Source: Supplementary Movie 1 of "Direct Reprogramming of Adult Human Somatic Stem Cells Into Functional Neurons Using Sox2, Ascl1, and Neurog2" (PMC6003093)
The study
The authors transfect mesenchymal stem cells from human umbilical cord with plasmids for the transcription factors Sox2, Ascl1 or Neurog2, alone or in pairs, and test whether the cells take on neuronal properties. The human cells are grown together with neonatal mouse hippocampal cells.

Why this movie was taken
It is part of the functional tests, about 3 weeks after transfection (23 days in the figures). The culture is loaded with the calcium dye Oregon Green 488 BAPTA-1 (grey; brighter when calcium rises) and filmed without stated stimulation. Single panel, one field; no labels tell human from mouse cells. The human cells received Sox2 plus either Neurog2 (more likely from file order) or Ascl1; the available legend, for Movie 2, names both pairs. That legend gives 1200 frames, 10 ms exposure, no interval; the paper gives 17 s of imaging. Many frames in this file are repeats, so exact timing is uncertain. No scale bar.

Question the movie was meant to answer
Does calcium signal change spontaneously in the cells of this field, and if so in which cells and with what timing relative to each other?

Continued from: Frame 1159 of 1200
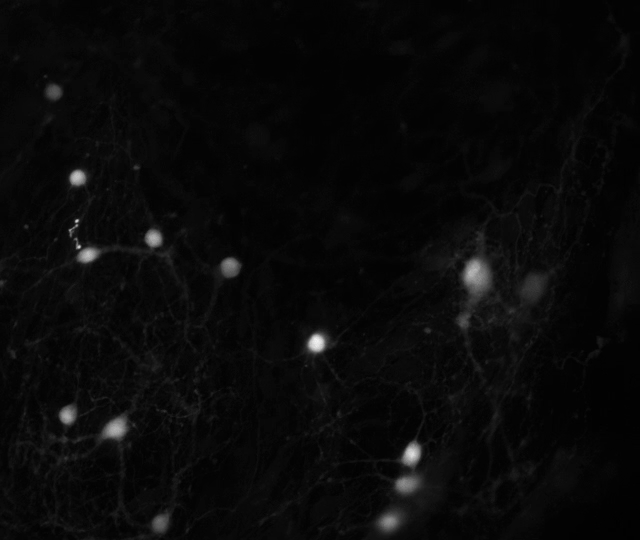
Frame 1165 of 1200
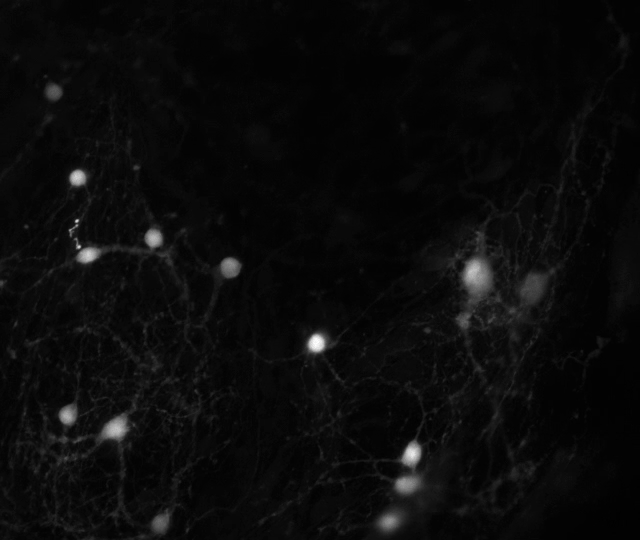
The network fires again: calcium rises almost together in neurites across the whole field, about 10.5 s after the first burst began if 17 s spans the file. The cells are quiet at frame 1159. By 1161 the cell with the arching process, the multipolar cell and the outermost upper left soma have started up, and by 1163 nearly all others follow. At 1165 the neurites have gone from about 7% to over 50% above rest. The dim soma climbs from about 3% to 32%, the lower of the central cell's close neighbours from 11% to 25%, and most other somata gain 4 to 13%. The bottom cell of the lower left group and the blurred lowest neighbour of the central cell barely respond.

Recruitment within about 60 ms again fits spikes spread by recurrent synapses, and is too fast for a glial wave. Unlike the first burst, no staircase in a few cells announces this one, and the early starters lead by only one or two frames, so no leader is firm. Human involvement cannot be judged.

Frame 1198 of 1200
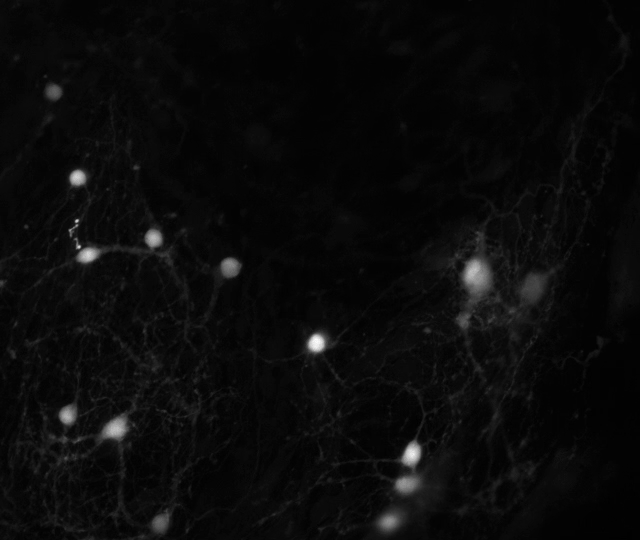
The second network volley is already over in the neurites, which peak near frames 1167 to 1169 at about 60% above rest and fall to about 42% by the end. The rise thus took only about 0.1 s and reached about a third of the first burst's gain, so the cells probably fired fewer spikes. The dim soma peaks and starts down, and the cell with the arching process, the multipolar cell and the central cell have begun at most a slight decline, as expected from slower somatic clearance.

One cell fires again by itself: between frames 1185 and 1189 the oval neighbour of the central cell steps up by about 3 to 4% of its resting signal while its neighbours and all neurite fields keep falling. That is the size of the small steps seen in other cells before the first burst, and probably one or a few extra spikes. The recording ends before recovery is complete, and one interval of about 10.5 s cannot establish a rhythm. Synaptic coupling remains probable rather than shown, and mouse neurons alone could account for everything.

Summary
This culture behaves like a small, mostly silent neuronal network that fires in whole-field bursts, with small events in a few cells between them. Assuming 17 s spans the file, most cells sit at resting calcium for about 6 s. At frame 207, three somata (the central cell, the cell with the arching process and the small lower left soma) step up by 3 to 4%. The same cells, joined by the outermost upper left soma, step up again at frames 385 to 415.

A network burst follows from frame 417. Neurites rise for about 0.45 s to some 180% above rest, and every soma rises, mostly by 45 to 90%. Neurites peak near frame 449 and lose half their gain in about 1.2 s. Somata peak later, the large tapered one near 515, and most take 2 to 6 s to halve. Some are still above rest at frame 1159. A second, shorter volley starts at 1161.

The likely mechanism is spiking that opens voltage-gated calcium channels, followed by slower removal by pumps and exchangers while the tightly binding dye releases calcium. Recurrent synapses probably spread the firing, but this was not tested. The central cell and its oval neighbour reach the top of the recorded range, so their peaks are underestimated.

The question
Yes: calcium changes spontaneously in the cells of this field. Two network events recruit neurites everywhere: frames 417 to 449 with slow recovery, and 1161 to 1169 with incomplete decay. All somata join the first; nearly all join the second, but the bottom lower left cell and the blurred lowest neighbour of the central cell hardly do. Recruitment takes about 60 ms, and somata reach half their rise up to about 0.15 s after neurites.

Not all activity is shared. Small steps occur in three or four cells at 207 and 385 to 415, and in one cell alone at 1185 to 1189. The cells that step alone are among the first to climb in the first burst. The second has no such prelude. Two bursts give no rhythm. Human participation cannot be judged because cells are unlabelled; mouse neurons alone could explain everything.

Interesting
First, a few cells may act as burst initiators. The central cell, the cell with the arching process and the small lower left soma fire together at 207 without a burst, then again in a staircase ending in one. In cortical cultures, some neurons consistently fire first at burst onset (PMC3704672). Confidence is high for the order, low for causation, since cells outside the field could drive them. Longer recordings, silencing single candidates, and a human-specific marker would test it.

Second, the second volley is weaker: neurites gain about a third as much as in the first, the rise lasts about 0.1 s instead of 0.45 s, and two cells almost drop out. Fewer spikes for each cell, from incomplete recovery or weaker drive, would explain this; bleaching would not, as the signal lost is only a few per cent. Confidence is high for the difference, low for the cause. Simultaneous electrophysiology would count the spikes.

Third, a beaded mesh surrounds the large tapered soma. It rises and falls with the other neurites, while the soma it surrounds peaks about 0.9 s later. It could be axon terminals on that cell, or crossing neurites. Confidence is moderate for the mesh, low for synapses. Synapsin, VGAT and VGLUT staining, a human-specific marker and paired recordings could show whether it is innervated, and by which species.

